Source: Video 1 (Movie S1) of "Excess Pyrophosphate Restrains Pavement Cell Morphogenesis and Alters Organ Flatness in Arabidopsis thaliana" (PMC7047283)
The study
The authors compare wild type with fugu5 mutants, which lack the vacuolar pyrophosphate-hydrolysing proton pump (H+-PPase), with angustifolia-1 (an-1), and with the double mutant. They examine cotyledon epidermis by electron microscopy, live imaging and modelling.

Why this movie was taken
Microtubules in young cotyledons are too dense to follow each one's full behaviour, so net growth was tracked by image subtraction. Living cotyledon epidermis expresses UBQ10::EYFP-TUB6 (fluorescent tubulin marking microtubules), imaged by spinning-disk confocal; growth was measured in 5-day-old seedlings. Left: fluorescence in grey. Right: the same field, apparently with microtubules in green and, in magenta, signal left after subtracting time-shifted images (three frames) from the originals, meant to mark growing regions; the colour key is inferred. Frames should be 5 s apart according to the methods. The movie has no printed clock, scale bar or genotype label, so which line is shown is unknown.

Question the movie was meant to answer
Where and how do cortical microtubules grow over time in these cells, and can that growth be tracked?

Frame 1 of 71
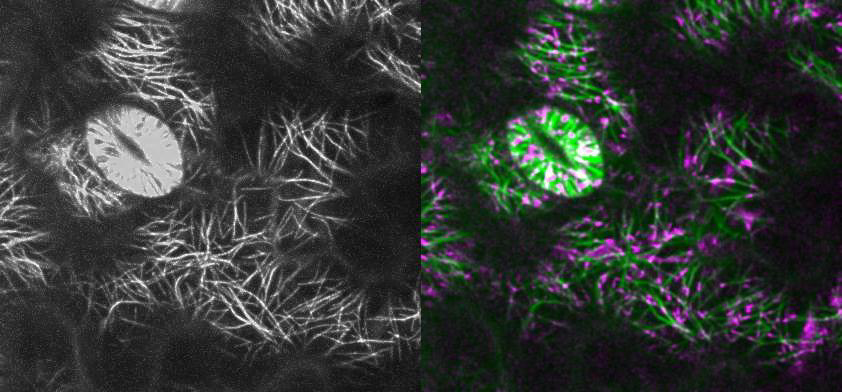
Pavement cells and a stomatal guard-cell pair share this young cotyledon epidermis, and EYFP-tubulin built into their polymer reveals the microtubules lying just beneath the plasma membrane. In plant cells generally, such microtubules grow mainly at their plus ends by adding GTP-tubulin, switch abruptly to shrinkage, and are renewed by nucleation, often on existing microtubules. They guide cellulose synthase, so their arrangement influences where walls yield and how pavement cells become lobed. The study asks whether losing the vacuolar pump that hydrolyses pyrophosphate, or losing ANGUSTIFOLIA, alters this system; the movie tests whether growth can be followed in such a dense array, in an unstated genotype.

At the start, the pavement cells hold a well-polymerised but locally varied cortex: roughly parallel microtubules beside the stoma give way to crossing, splayed ones in neighbouring regions. The dark gaps are probably cortex outside the focal plane rather than cortex lacking microtubules. The guard cells carry a much denser array radiating from the pore, typical of cells whose radially arranged cellulose helps control opening. The subtraction signal forms short, scattered segments along and at the ends of microtubules, suggesting many dispersed growth sites, though a single frame cannot separate elongation from sideways movement or focus changes. In the very bright guard cells, it is less trustworthy.

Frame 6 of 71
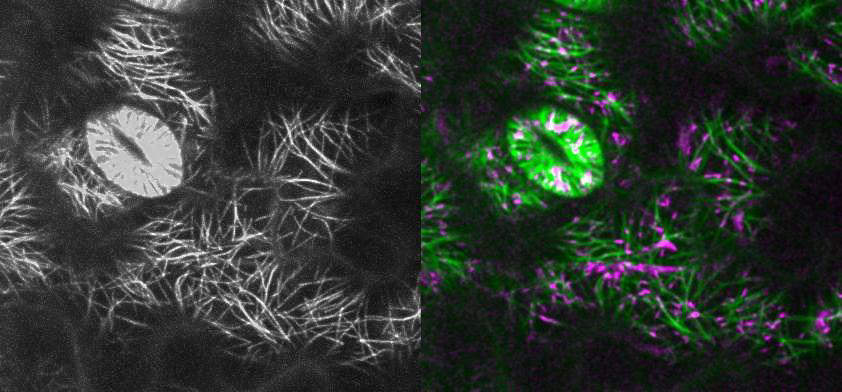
The pavement cells extend many microtubules at once while holding the overall array steady: over about 25 s the splayed and parallel domains keep their places, while compact subtraction spots creep step by step along microtubule tracks. Each mark shows tubulin signal gained over the following 15 s, so a spot that moves steadily reports plus-end polymerisation. Dozens do so through the whole interval, at about a sixth of the guard-cell pair's length per minute, or 3 to 4 µm per minute if the pair is about 20 µm long. Growth at so many independent sites, presumably offset by shrinkage elsewhere, lets alignment outlast individual polymers.

Not all of the signal fits growth. A broad streak builds up across the pavement-cell cortex below the stoma, about as long as the guard-cell pair. Even at the 7.4 µm per minute measured in other wild-type Arabidopsis epidermis (PMC5443160), one tip could not lay this down so quickly. Diffuse patches also change along the edge of the splayed array and at the far end of the lower one without leaving filaments. These are more likely tubulin-containing cytoplasm near the cortex.

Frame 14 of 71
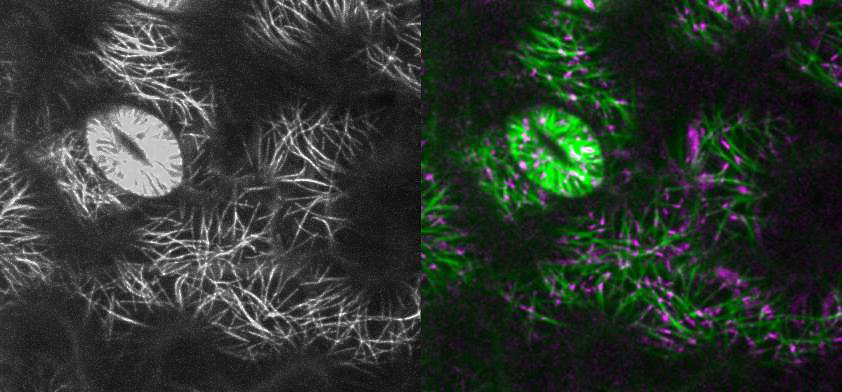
The pavement cells keep extending microtubules within a stable array: across about 40 s the parallel and splayed domains hold their orientation, while compact subtraction spots advance along them at the same slow pace as before. New polymer is added along tracks close to the existing ones, which would preserve direction as single microtubules come and go.

The broad streak below the stoma marks filling for about 15 s, fragments and is gone by about 25 s. The tubulin image shows what it was: a smooth haze between the microtubules brightens there until about halfway through the interval and then declines, with no new bundle. Because the subtraction marks only gains over the next three frames, the streak ends while the haze is still present. The haze first shifts away from the stoma, then starts back toward it as a diffuse patch is marked on that side. A second patch farther along the array, already faintly present, strengthens as the first fades. Tubulin-containing cytoplasm moving beneath the cortex explains all of this.

The guard cells' subtraction signal peaks and then falls across the pair, while their radial array stays put. Such a joint change suggests a slight focus or brightness shift more than coordinated growth.

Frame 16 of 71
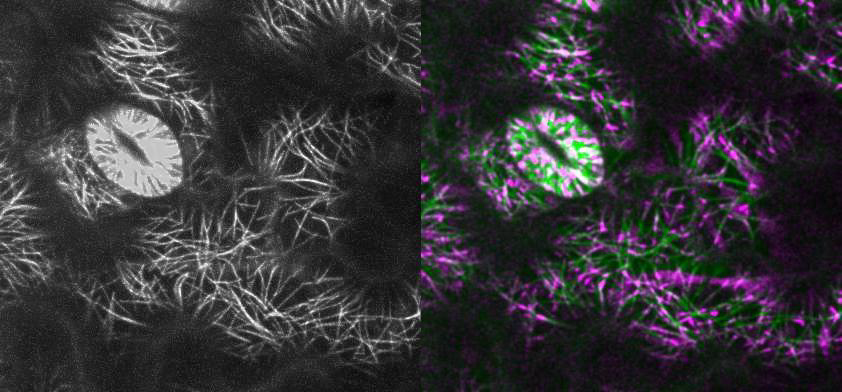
The pavement cells keep their microtubule arrays essentially unchanged over these 10 s, so the jump in subtraction signal is not a burst of polymerisation. Signal spreads from compact spots to long stretches of many microtubules, in pavement and guard cells together. The tubulin image has meanwhile become several per cent dimmer and less sharp, and the subtraction marks its recovery over the next three frames, as expected when tissue slips slightly out of focus and returns. Dozens of growing ends still advance through the surge at their earlier speed, so assembly itself does not accelerate.

Cytoplasm also seems to be moving beneath the cortex. In the pavement-cell region away from the stoma, a diffuse patch enlarges, then within one 5 s step a straight band longer than the guard-cell pair spans the array and fades into the dark area beyond. No matching bundle forms in the tubulin image. A cytoplasmic strand carrying free tubulin, swinging into focus or filling by streaming, fits this far better than tip growth. The patch in the splayed array likewise spreads, then reaches that array's outer edge.

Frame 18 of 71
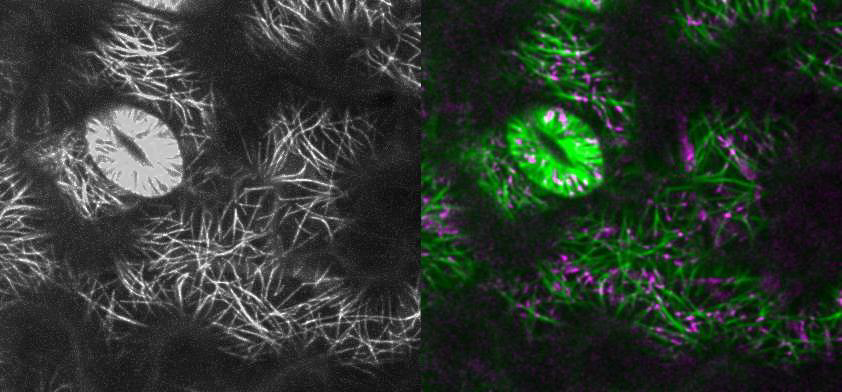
The pavement cells continue site-by-site microtubule growth, now easier to see because the marking of whole filaments recedes. Over 10 s the subtraction signal shrinks in pavement and guard cells alike, from long stretches of many microtubules to small separate spots, while the tubulin image regains brightness and sharpness. This supports the earlier reading of a brief focus shift. Many of the remaining spots sit at the ends of microtubules and have kept advancing at a steady pace through the surge and out of it, so they are sites of plus-end assembly that the surge only masked.

The long straight band breaks up within 5 s, leaving a short thin segment and a fading patch at its outer end. Because the subtraction compares images three frames apart, lasting new polymer should stay marked for about 15 s, so the material itself probably left the plane, as a moving cytoplasmic strand would. Beside the splayed array, on the side facing the stoma, another broad streak forms and persists through the second step; its blurred width again suggests cytoplasm rather than one growing microtubule.

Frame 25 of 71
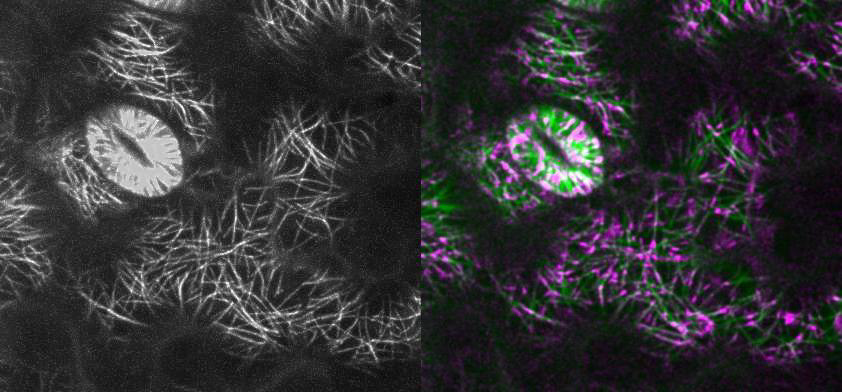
The pavement cells keep adding polymer at scattered plus ends while their arrays hold the same layout. For the first 10 s or so the subtraction signal stays confined to small spots, many of which move along the microtubules at a constant pace through most of the interval. It then builds gradually and, within the last 5 s step, jumps across pavement and guard cells together, outlining whole microtubules and the guard cells' radial bundles. Tubulin polymer shows no rise to match; instead the whole tubulin image has slowly dimmed by nearly a tenth and lost sharpness. The surge therefore marks the beginning of a return to focus rather than synchronised growth.

The streak beside the splayed array fades within about 10 s. The straight band below the stoma, however, returns along nearly the same line, lengthens, breaks up and partly reappears. It may therefore be a fairly fixed cytoplasmic strand, perhaps actin-supported, through which tubulin-containing cytoplasm passes in pulses, rather than one that left the plane for good as I suggested earlier.

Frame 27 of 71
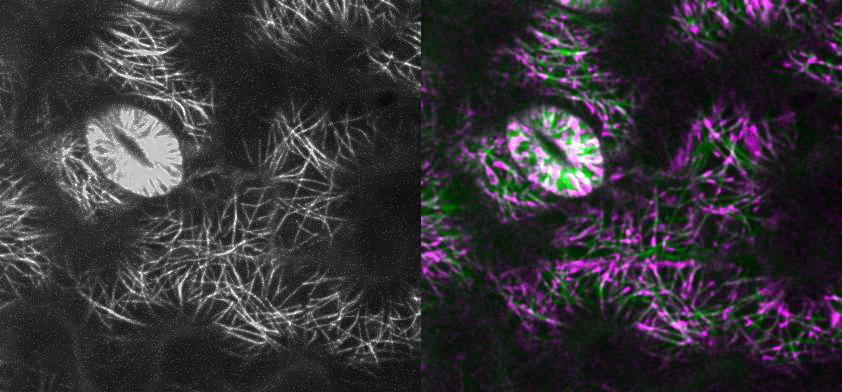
The pavement cells keep growing microtubules within their parallel and splayed arrays through these 10 s, although subtraction signal stays high along whole microtubules and in the guard cells. That persistence needs no sustained growth burst: with a three-frame comparison, one return of the dimmed tissue to focus marks unchanged polymer for about 15 s. Individual tips can still be followed beneath it, with about a hundred marked ends advancing along their tracks at the same speed as before. Assembly is thus superimposed on the disturbance, not replaced or driven by it.

Cytoplasm probably keeps rearranging beneath the cortex. Below the stoma, the straight band weakens at the first step, then returns longer than the guard-cell pair within the next 5 s. A parallel stretch of tubulin without subtraction signal now lies beside it on the stoma-facing side, as a strand shifting sideways might produce, so the band need not reflect only pulses along a fixed track. A diffuse streak also forms along the splayed array's stoma-facing edge and persists, again too broad for one growing microtubule.

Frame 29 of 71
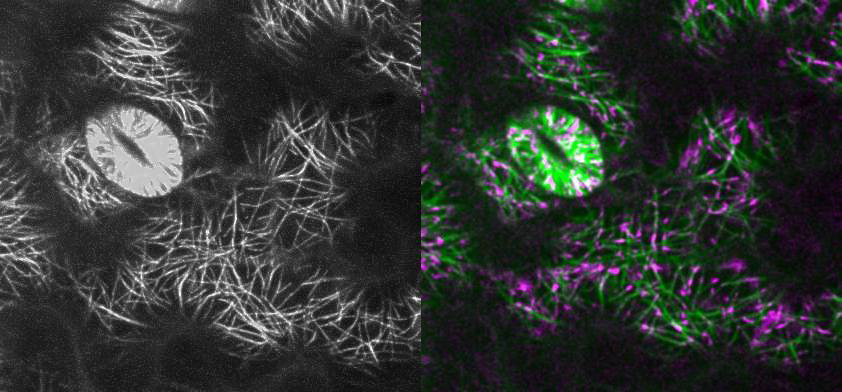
The pavement cells again show scattered microtubule growth clearly, with the parallel and splayed arrays unchanged. Over 10 s the subtraction signal retreats from whole microtubules to short segments, and most of it leaves the guard cells while their radial tubulin stays bright. The decline comes about 15 to 20 s after the surge, as expected once one recovery of focus has passed out of the three-frame comparison, which strengthens that explanation over a growth burst. About a hundred short marks move on along their microtubules through both steps, each by only a few per cent of the guard-cell pair's length, which is the steady advance of plus ends adding tubulin. The marks report gains only, so how far shrinkage balances them is not shown.

Below the stoma, the long band loses its outer stretch within 5 s and then breaks into pieces, with a separate blurred patch appearing near its former outer end. The smooth haze there begins shifting away from the stoma. Beside the splayed array, the diffuse streak dims and then re-forms as a shorter patch. Cytoplasm moving beneath the cortex probably still explains both.

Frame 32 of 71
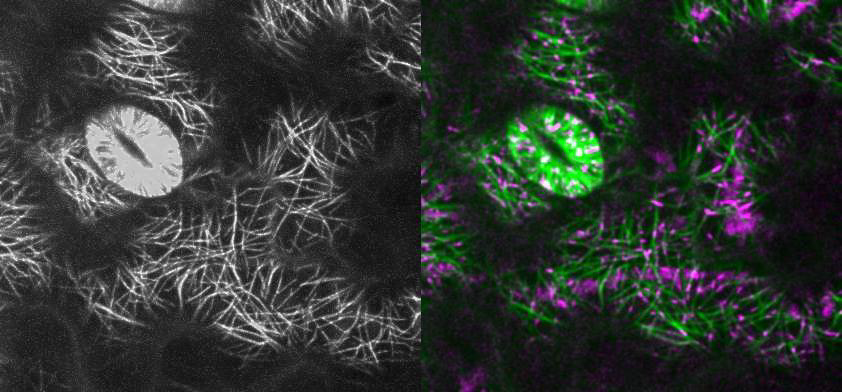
The pavement cells hold their microtubule arrays steady while cytoplasm beneath the cortex shifts in several places at once. Along the splayed array's edge facing away from the stoma, a diffuse subtraction patch spreads and its leading end advances about half the guard-cell pair's length in 10 s, ending as a broad mass with no new bundle in the tubulin image. Below the stoma, the long band re-forms within one 5 s step from scattered pieces and persists through the next. The tubulin haze on its stoma-facing half moves sideways, away from the stoma, supporting a strand that drifts as well as fills. The guard cells show no joint surge this time, so a whole-field focus shift is unlikely; local streaming of tubulin-containing cytoplasm fits better.

Inside both the patch and the band, short microtubule segments are also marked. Passing cytoplasm could brighten unchanged polymer there, so stationary spots in these zones are weak evidence of growth. Elsewhere many spots continue moving along microtubules at the usual slow tip speed, several times slower than the spreading patch, so plus-end growth and cytoplasmic movement can be told apart by pace.

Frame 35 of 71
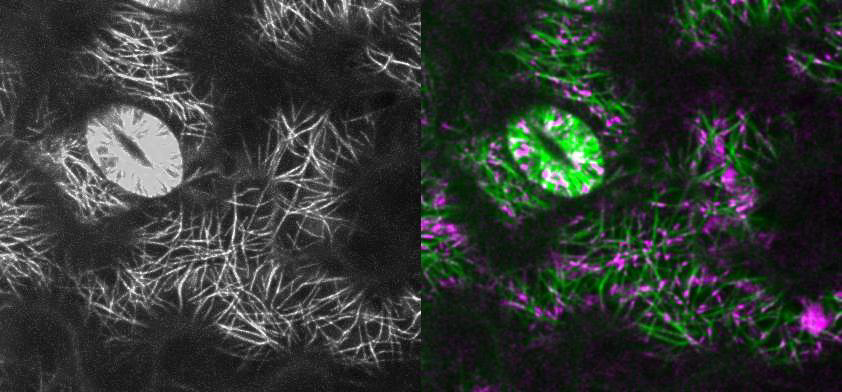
The pavement cells keep shifting cytoplasm beneath a stable microtubule cortex, with the activity moving from one place to another over these 15 s. The patch in the splayed array is broadest after 5 s, then breaks into pieces, some lying further back, as the haze between its microtubules rises. Meanwhile a compact mass builds from small spots at the far end of the array below the stoma and stays there through the last step. No bundle appears there, so a pocket of tubulin-containing cytoplasm pressing into the focal plane is likelier than a cluster of growing tips.

The long band shrinks to its middle stretch by 10 s and is almost gone by 15 s. Its haze nevertheless remains in the tubulin image, displaced farther from the stoma, so the loss of marking means that filling stopped, not that the cytoplasm left.

In the gap between the stoma and the splayed array, one thin, curved microtubule visibly shortens from its free end while a neighbouring marked end grows away from the stoma. Growth and shrinkage side by side are what balanced turnover requires, and dispersed tips elsewhere keep advancing.

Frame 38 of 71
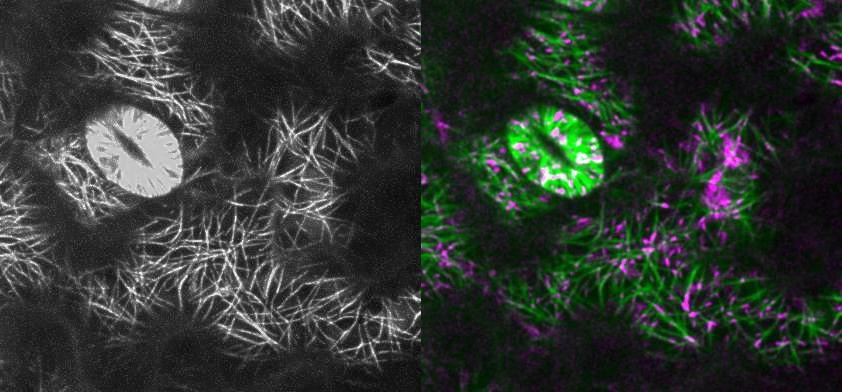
The pavement cells' cytoplasm moves again beneath arrays that keep their layout. The compact mass at the far end of the array below the stoma loses its subtraction marking within 10 s, but the tubulin image shows haze rising there by about a third, so cytoplasm has arrived and stopped filling rather than gone. In the splayed array, diffuse signal first reaches the margin facing the lower array. A dense mass then forms among the microtubules within 5 s, joined by a second at the next step, while the haze between filaments brightens and no bundle forms. Streaming cytoplasm therefore remains likelier than clustered growth. The guard cells stay steady, arguing against a whole-field focus shift.

One microtubule between the stoma and the splayed array gives clear evidence of growth. Its marked end moves away from the stoma through all three steps, at about the pace of other tips, and a thicker, brighter stretch of tubulin lengthens behind it along a thinner existing filament. Growth along an older neighbour would help preserve direction. The curved microtubule beside it keeps shortening. Below the stoma, the long band does not return, and advancing tips remain scattered along the microtubules.

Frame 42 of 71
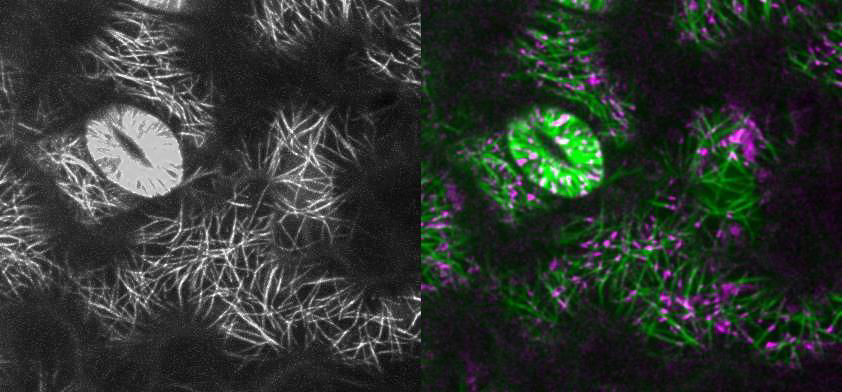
The pavement cells fill the space beneath the splayed array with cytoplasm over most of these 20 s, leaving its microtubules in place. The two diffuse masses shrink within 5 s, while a separate patch appears briefly at the array's outer edge. The half nearer the lower array then loses most subtraction signal, yet a smooth tubulin haze between its microtubules keeps brightening until about 15 s and only starts to fall in the last step, as a new mass is marked at the opposite outer margin. The subtraction marks only gains over the next three frames, so the unmarked haze is cytoplasm already in place and about to drain. Haze filling the spaces between filaments indicates unpolymerised tubulin, supporting streaming over clustered growth.

Below the stoma, compact spots become more crowded in the far part of the array in the last two steps. Local plus-end assembly could explain this, though a blurred patch among them suggests some cytoplasmic contribution. At the isolated microtubule, the thin filament that ran ahead of the thicker stretch breaks away between two frames, while a second marked end begins growing parallel to it. The closely spaced segments are therefore neighbouring tips, not one uncertain tip.

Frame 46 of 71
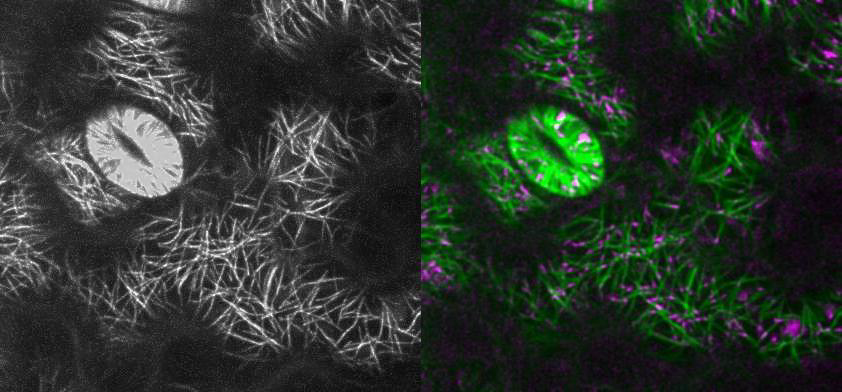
The pavement cells drain cytoplasm from beneath the splayed array, whose microtubules stay in place. The tubulin haze falls steeply within 10 s in the half nearer the lower array and more slowly in the other, while the mass at the outer margin shifts outward and shrinks. Between this array and the lower one, a narrow straight band forms within 5 s, sharpens, then fades by 20 s. It spans too far for one growing tip in that time, and leaves no matching long microtubule, so a cytoplasmic strand is likelier. Another compact mass appears toward the far end of the lower array in the last two steps, near where one formed earlier, suggesting that cytoplasm revisits this region.

The crowded spots below the stoma thin out within about 10 s, but the number of advancing tips there does not clearly fall, so the crowding may have been partly cytoplasm. At the isolated microtubule, the thick bright stretch goes on lengthening toward a crossing microtubule, and the second, parallel tip beside it advances steadily at a similar rate. Two adjacent microtubules growing the same way make plus-end assembly the best explanation; sideways movement would not lengthen them.

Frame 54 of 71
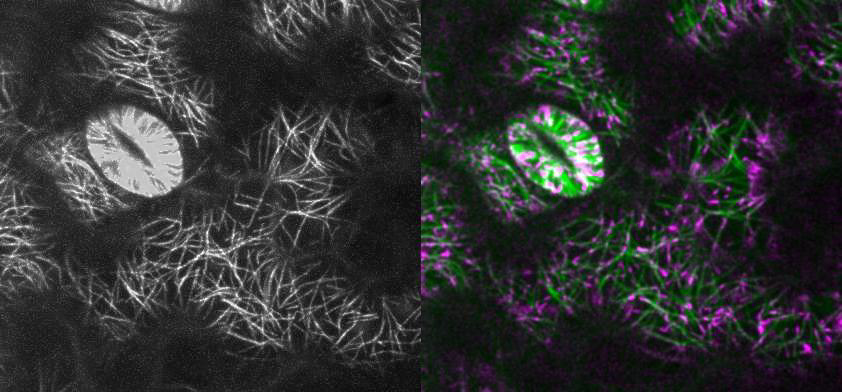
The pavement cells go on adding microtubule polymer at scattered plus ends, but two whole-tissue disturbances partly hide it. Subtraction signal rises in pavement and guard cells together within 15 s, retreats to spots by 25 s, then climbs again over the last 15 s, while every array keeps its layout. The tubulin image is slightly dimmer and softer than before, and the tips keep their speed, so this shared timing favours small focus shifts over coordinated assembly.

Cytoplasm beneath the splayed array keeps circulating even though most of the haze has drained. The outer-margin mass swells for about 15 s as another forms among the microtubules; the outer one disperses by 25 s and the inner by about 30 s, and a narrow patch hugs the outer margin in the last step. The mass toward the far end of the lower array also breaks up within about 20 s, leaving no bundle.

As the inner mass clears, compact spots among closely spaced microtubules in the splayed array move along their tracks at the usual slow pace, several toward the stoma and others in different directions. Plus-end assembly therefore runs both ways through this array. The isolated microtubule meanwhile reaches the crossing one and stops lengthening.

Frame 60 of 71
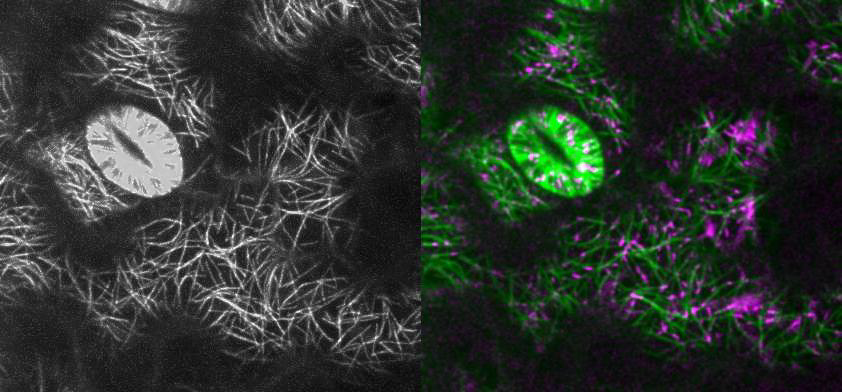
The pavement cells continue dispersed microtubule assembly while streaming cytoplasm becomes active again beneath parts of the cortex. Subtraction signal drains from the guard cells over about 25 s, with their radial array intact, and the elongated marks in the pavement cells shorten to separate spots. That delay roughly suits a small displacement passing out of the three-frame comparison. Many spots in the lower array lie at microtubule ends and keep advancing along them. The isolated microtubule now turns over: after pausing at the one it met, its thick stretch shortens and is gone within about 20 s. In other cotyledon and leaf epidermis most catastrophes follow such encounters, often after a pause (PMC4715342).

Diffuse masses follow the opposite course to the guard cells. The splayed array's narrow margin patch breaks up within about 15 s; new masses then build at two places along that outer margin, and another spreads within the lower array, well short of the far-end site used earlier. A compact patch also appears in the pavement cell on the stoma's other side. Because these grow as the guard cells quieten, a whole-field focus shift is unlikely. Without matching bundles, local streaming of tubulin-containing cytoplasm fits better than clustered growth.

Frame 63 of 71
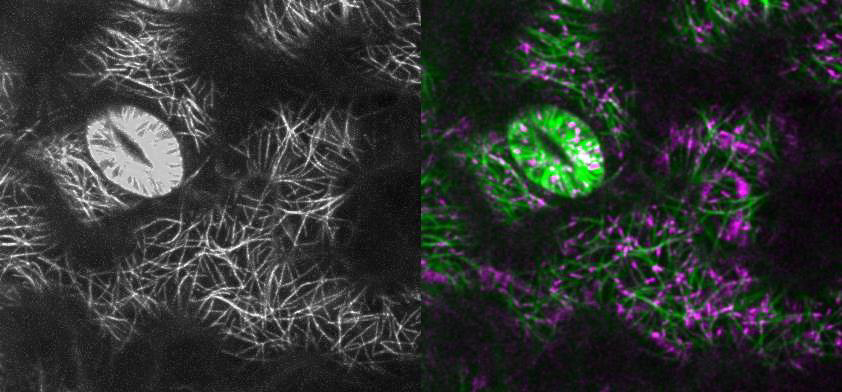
The pavement cells combine dispersed microtubule assembly with fresh cytoplasmic movement beneath a stable cortex. The mass in the lower array loses most of its marking within 5 s, but haze stays between the microtubules there, so the cytoplasm has arrived rather than left. At the next step, subtraction signal spreads through both pavement arrays, and diffuse patches appear along the lower array's opposite end, then partly fade. The guard cells gain only modest signal, so a small focus shift may contribute but would not easily explain these local patches.

In the splayed array, the outer-margin masses break up and spread inward, and by 15 s an arc curves around a patch with little subtraction signal. No curved bundle matches it; cytoplasm passing around an organelle could make such a shape, though no organelle is identifiable.

Below the stoma, a tight cluster of short segments persists through all three steps where several microtubules meet. At least one marked end moves in toward this spot as the interval opens, and another begins moving away on the stoma's side soon after. Tips converging and crossing explain the cluster without special activity; repeated nucleation on existing microtubules remains possible but is not shown.

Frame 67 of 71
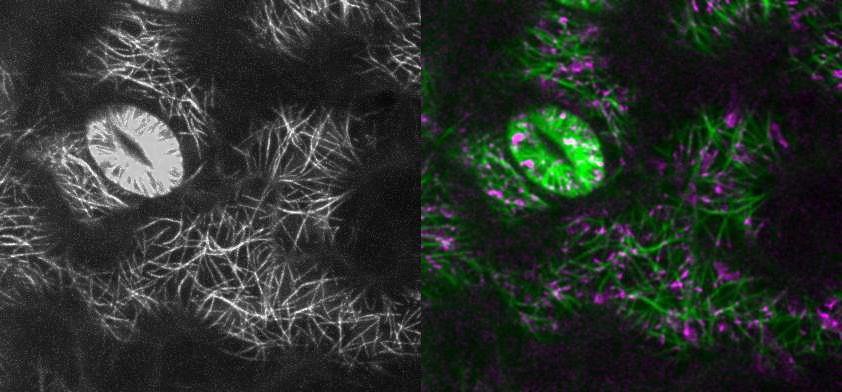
The pavement cells let cytoplasm settle beneath the splayed array, leaving dispersed assembly easier to see along unchanged microtubules. The arc breaks up within 5 s and the mass beside it thins to small spots by 10 s, with no curved bundle left behind, so it was not new polymer. A faint, smooth tubulin haze then lies between the microtubules there, as unpolymerised tubulin would.

Elsewhere cytoplasm seems to stay active: a patch on the lower array's margin facing the splayed one condenses into a short, blunt streak by 15 s and persists, while signal returns to the far end over the last two steps, supporting repeated visits to that site.

In the gap between these arrays, marked ends advance along thin microtubules through the interval, one of them away from the stoma, at about a sixth to a fifth of the guard-cell pair's length per minute. That is the steady plus-end assembly seen elsewhere. The guard cells gain a few compact marks beside the pore; a shared focus shift beginning to return, or organelle movement, might explain them.

